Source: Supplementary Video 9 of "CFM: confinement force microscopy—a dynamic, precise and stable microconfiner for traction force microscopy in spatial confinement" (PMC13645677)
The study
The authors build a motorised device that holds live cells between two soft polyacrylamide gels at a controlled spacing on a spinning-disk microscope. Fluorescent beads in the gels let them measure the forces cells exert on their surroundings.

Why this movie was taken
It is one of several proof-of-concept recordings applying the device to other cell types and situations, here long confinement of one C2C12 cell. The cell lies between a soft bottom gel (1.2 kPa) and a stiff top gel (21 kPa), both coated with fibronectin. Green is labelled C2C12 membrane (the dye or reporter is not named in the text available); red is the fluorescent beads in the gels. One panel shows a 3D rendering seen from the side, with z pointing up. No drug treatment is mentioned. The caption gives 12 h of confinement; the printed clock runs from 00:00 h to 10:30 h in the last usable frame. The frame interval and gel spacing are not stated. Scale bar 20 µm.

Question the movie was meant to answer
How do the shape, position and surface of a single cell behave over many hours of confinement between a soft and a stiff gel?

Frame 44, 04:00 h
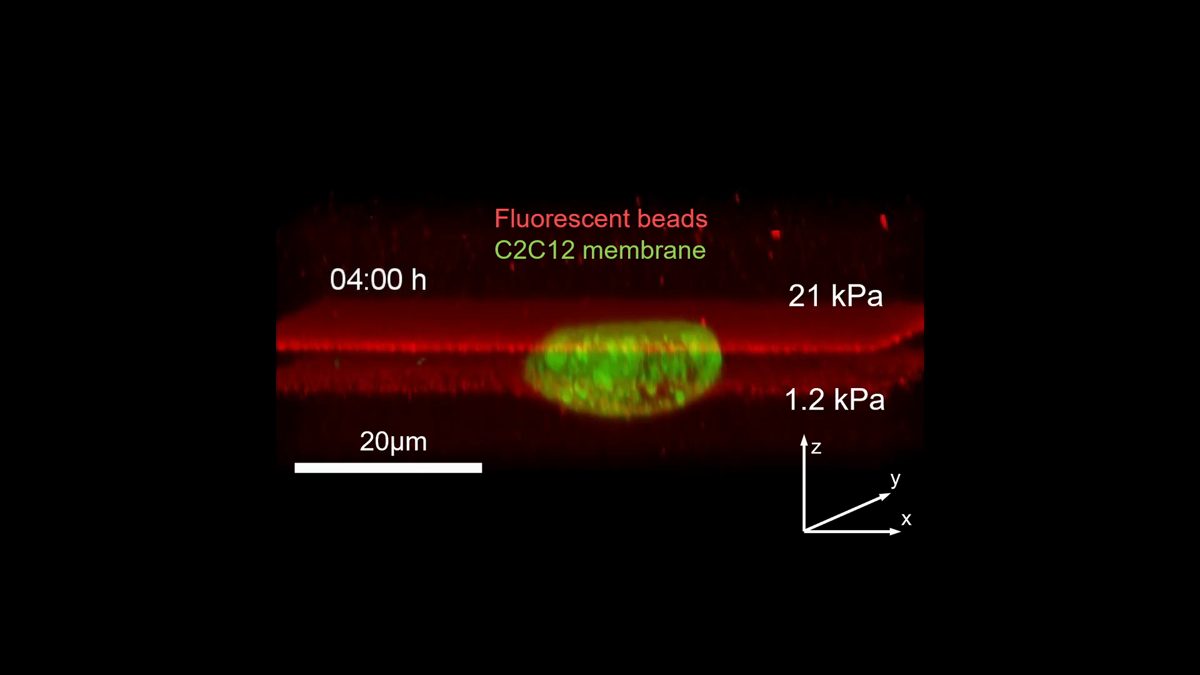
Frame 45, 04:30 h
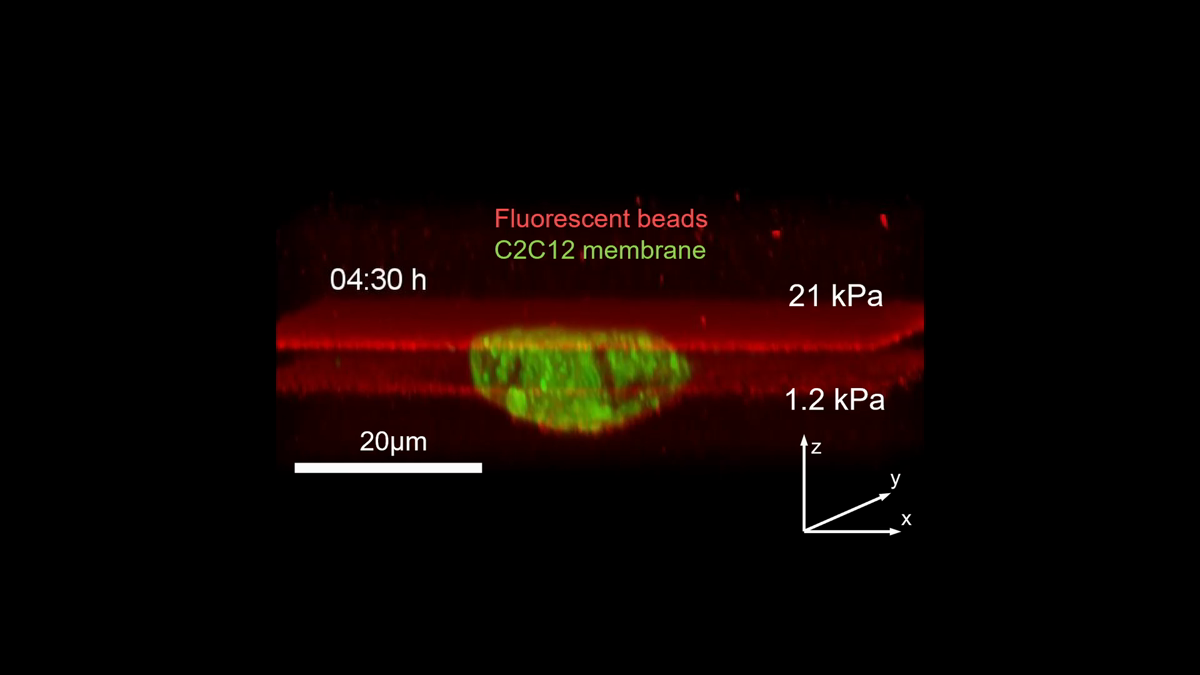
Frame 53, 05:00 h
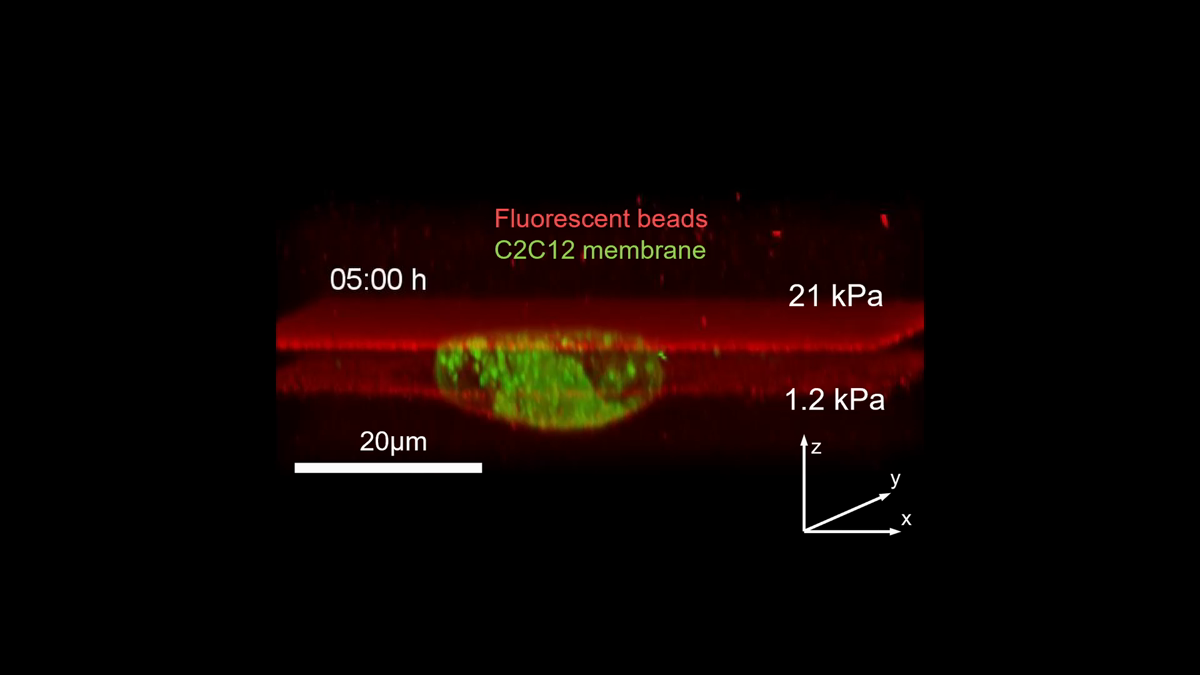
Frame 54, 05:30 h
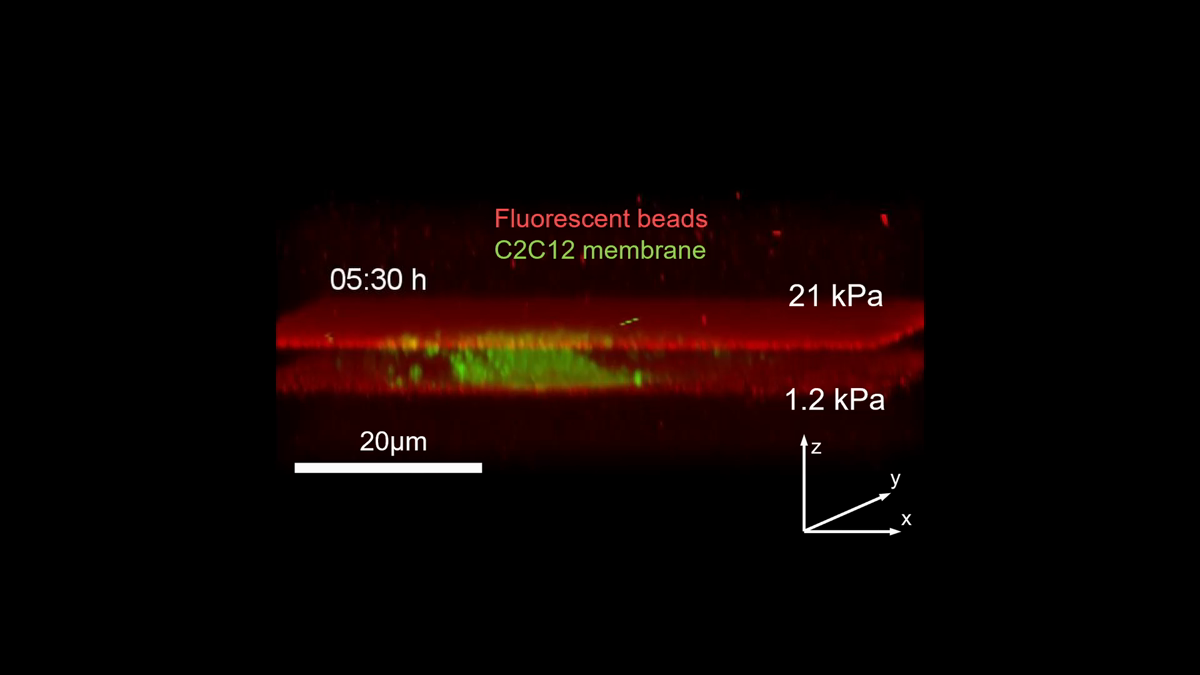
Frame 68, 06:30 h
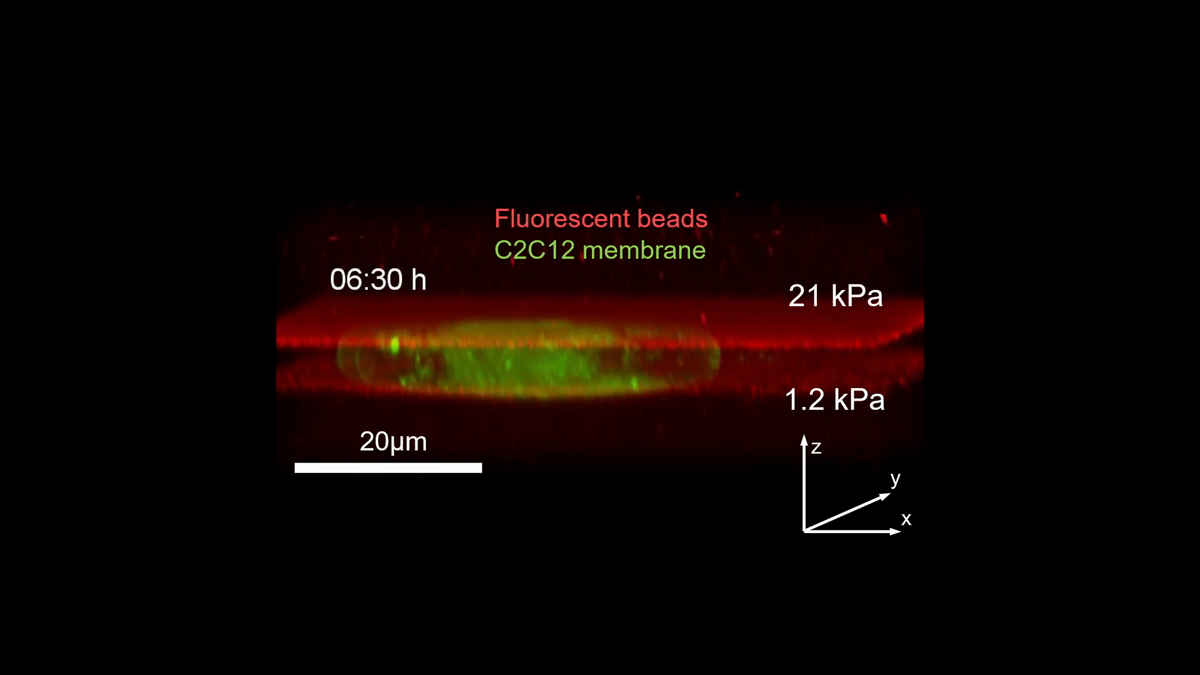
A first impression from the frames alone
Loss of the soft-gel bulge coincides with near-symmetric extension of dim capsule-like ends. Seen: between two half-hour volumes the lower face rises about 4 µm, the soft gel springs back, and a dim envelope reaches about 7–8 µm beyond both former ends, while gel spacing away from the cell stays steady. The new ends are smooth, convex and membrane-poor. Inference: a rounded, pressurised cell lost its ability to hold the bulge, and volume was expelled along the gap. The elastic energy stored in the soft gel could have helped drive contents outward, so the soft substrate would act as a spring that feeds blebs. Alternatives are polar blebbing in a failed division, membrane rupture, or fast respreading. Asymmetric stiffness as a cause of bipolar ejection is not addressed by the background.

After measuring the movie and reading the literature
Dying muscle cell loses its gel dent
One muscle precursor cell squeezed between a soft and a stiff gel rounds up and dents the soft gel, then within half an hour the dent vanishes and pale ends extend along the gap; the authors already show this as cell death with loss of force.

What cannot be tested comes first. This is one cell and one event, imaged every 30 minutes, with no actin, volume or permeability marker. Whether the gel pushed the cell or merely followed its collapse cannot be settled here.

The observation itself is real. A C2C12 cell rounds between a 1.2 kPa and a 21 kPa gel and presses a dent into the soft one. The dent is 4.8 µm deep at 04:30, 4.4 µm at 05:00 and 0.6 µm at 05:30, while gel surfaces away from the cell move about one pixel. The bead layer flattens too. In the same interval a dim envelope appears about 7 µm beyond each former end. By 06:00 it is less even, 9.7 µm left and 6.3 µm right, and has smooth, convex caps.

The interpretation divides into parts. That a pressurised cell lost its hold on the dent agrees with the authors' stress plot, where normal stress falls from about 220 Pa at 05:00 to nearly zero at 05:30. That the gel acted as a useful spring is untested. In its favour, most of the lengthening coincides with recoil. Against it as the whole story, the cell keeps enlarging in side view after recoil is over and re-dents the gel from 0.6 to 1.3 µm; the gel is then being loaded, not releasing energy. That growth is partly uncertain because the dim ends also brighten, and the paper's eight-cell average shows no clear secondary rise.

The source paper explains the event. The caption says the cell is dying, and the supplement states that the dye, CellMask Deep Red, is toxic under strong laser light and that rounding and indentation precede membrane rupture. Supplementary Fig. 4 shows this cell at 05:30 and 06:30, pale ends included. The later rise in green while beads fade fits dye entering a ruptured cell, but that is inference.

A review of necrotic death (PMC3513597, opened) describes the same general sequence: the cytoskeleton fails, then pressure and water entry drive blebs and swelling. The paper cited for dye toxicity (PMC9232152, opened) avoided fluorescence in long recordings because of photodamage, but the passages read show no such shape change.

A live HeLa cell in Video 12 forms dim blebs with only partial stress loss. None of the three movies opened contains a dying C2C12 cell, so repetition is untested. Failed division lacks a furrow or daughters.

The finding is therefore already in the paper as cell death with stress collapse. The two-sided shape and a possible assist from gel recoil remain unmentioned in the passages read, with one cell behind them.

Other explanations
1. Gel elastic energy helps drive contents into the ends (first reader). Meaningful contribution about 20%, 0 of 1 events resolve it. For: most of the lengthening (about 7 µm per end) occurs in the same interval as recoil, and a recoiling gel must do some work on the cell. Against: recoil is also the plain result of lost pressure; the body and the left end keep growing after recoil is complete, while the gel is pushed down again (0.64 to 1.28 µm; normal stress about 0 to about 38 Pa by 06:30), and the gel cannot be the energy source then. Tests needed and not available: second-scale imaging; stiff/stiff gels.
2. Failed division with polar blebs, about 6%. For: rounding against a gel resembles mitosis (PMC7063569, abstract). Against: no furrow or daughters; authors report death.
3. Live respreading or ordinary blebbing, about 5%. The live HeLa cell in Video 12 makes dim blebs but its normal stress falls only from about 210 to about 170 Pa in 8 min (1 cell).
4. Drift, gap change or display artefact, about 2%: far gel lines steady, red surface itself flattens.

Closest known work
PMC13645677 (source, opened; supplements 5-8, 20, 29, 30): nearest. Same cell and event, gel recoil measured as stress and interpreted as death; does not discuss bipolar ends or a spring.
PMC3513597 (review of oncosis, opened): in necrosis the cytoskeleton fails, then intracellular pressure and Na+/water entry produce blebs, swelling and rupture. Same kind of process; no confinement, gels or force measurement.
PMC9232152 (the paper's ref 16 for dye toxicity, opened): used CellMask Deep Red on gels and switched to bright field to avoid photodamage from membrane markers; the passages read do not show cell death or this shape change.
PMC9027987 (photoimmunotherapy review, abstract only): light-induced membrane damage gives swelling, blebbing and rupture.
PMC7063569 (division under hydrogel, abstract only): rounding under a gel, in live mitosis.
Left as new: only the two-sided shape and a possible gel contribution, in one cell.

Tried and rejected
My own first reading that the ends were asymmetric and not capsule-like at 05:30 was weakened by a log-scaled check: the dim envelope is already there, about 7 µm each side. My claim of conserved side area during recoil is also withdrawn; it depends on threshold (-4% to +15%). A check gel depths of 6-7 µm at x = 360-427 were scale-bar text; replaced by a check at x >= 430. The 00:00 indentation of 3.53 µm in a check is not trusted. Low-threshold edges catch a speck near x = 338 and debris on the right. Drift and gap change rejected. Videos 1 and 2 show a stable gap and live compression, not death. Searches 11, 12, 17-19 and 26-28 found nothing on gel recoil driving bipolar extension; title and abstract searches do not prove absence.

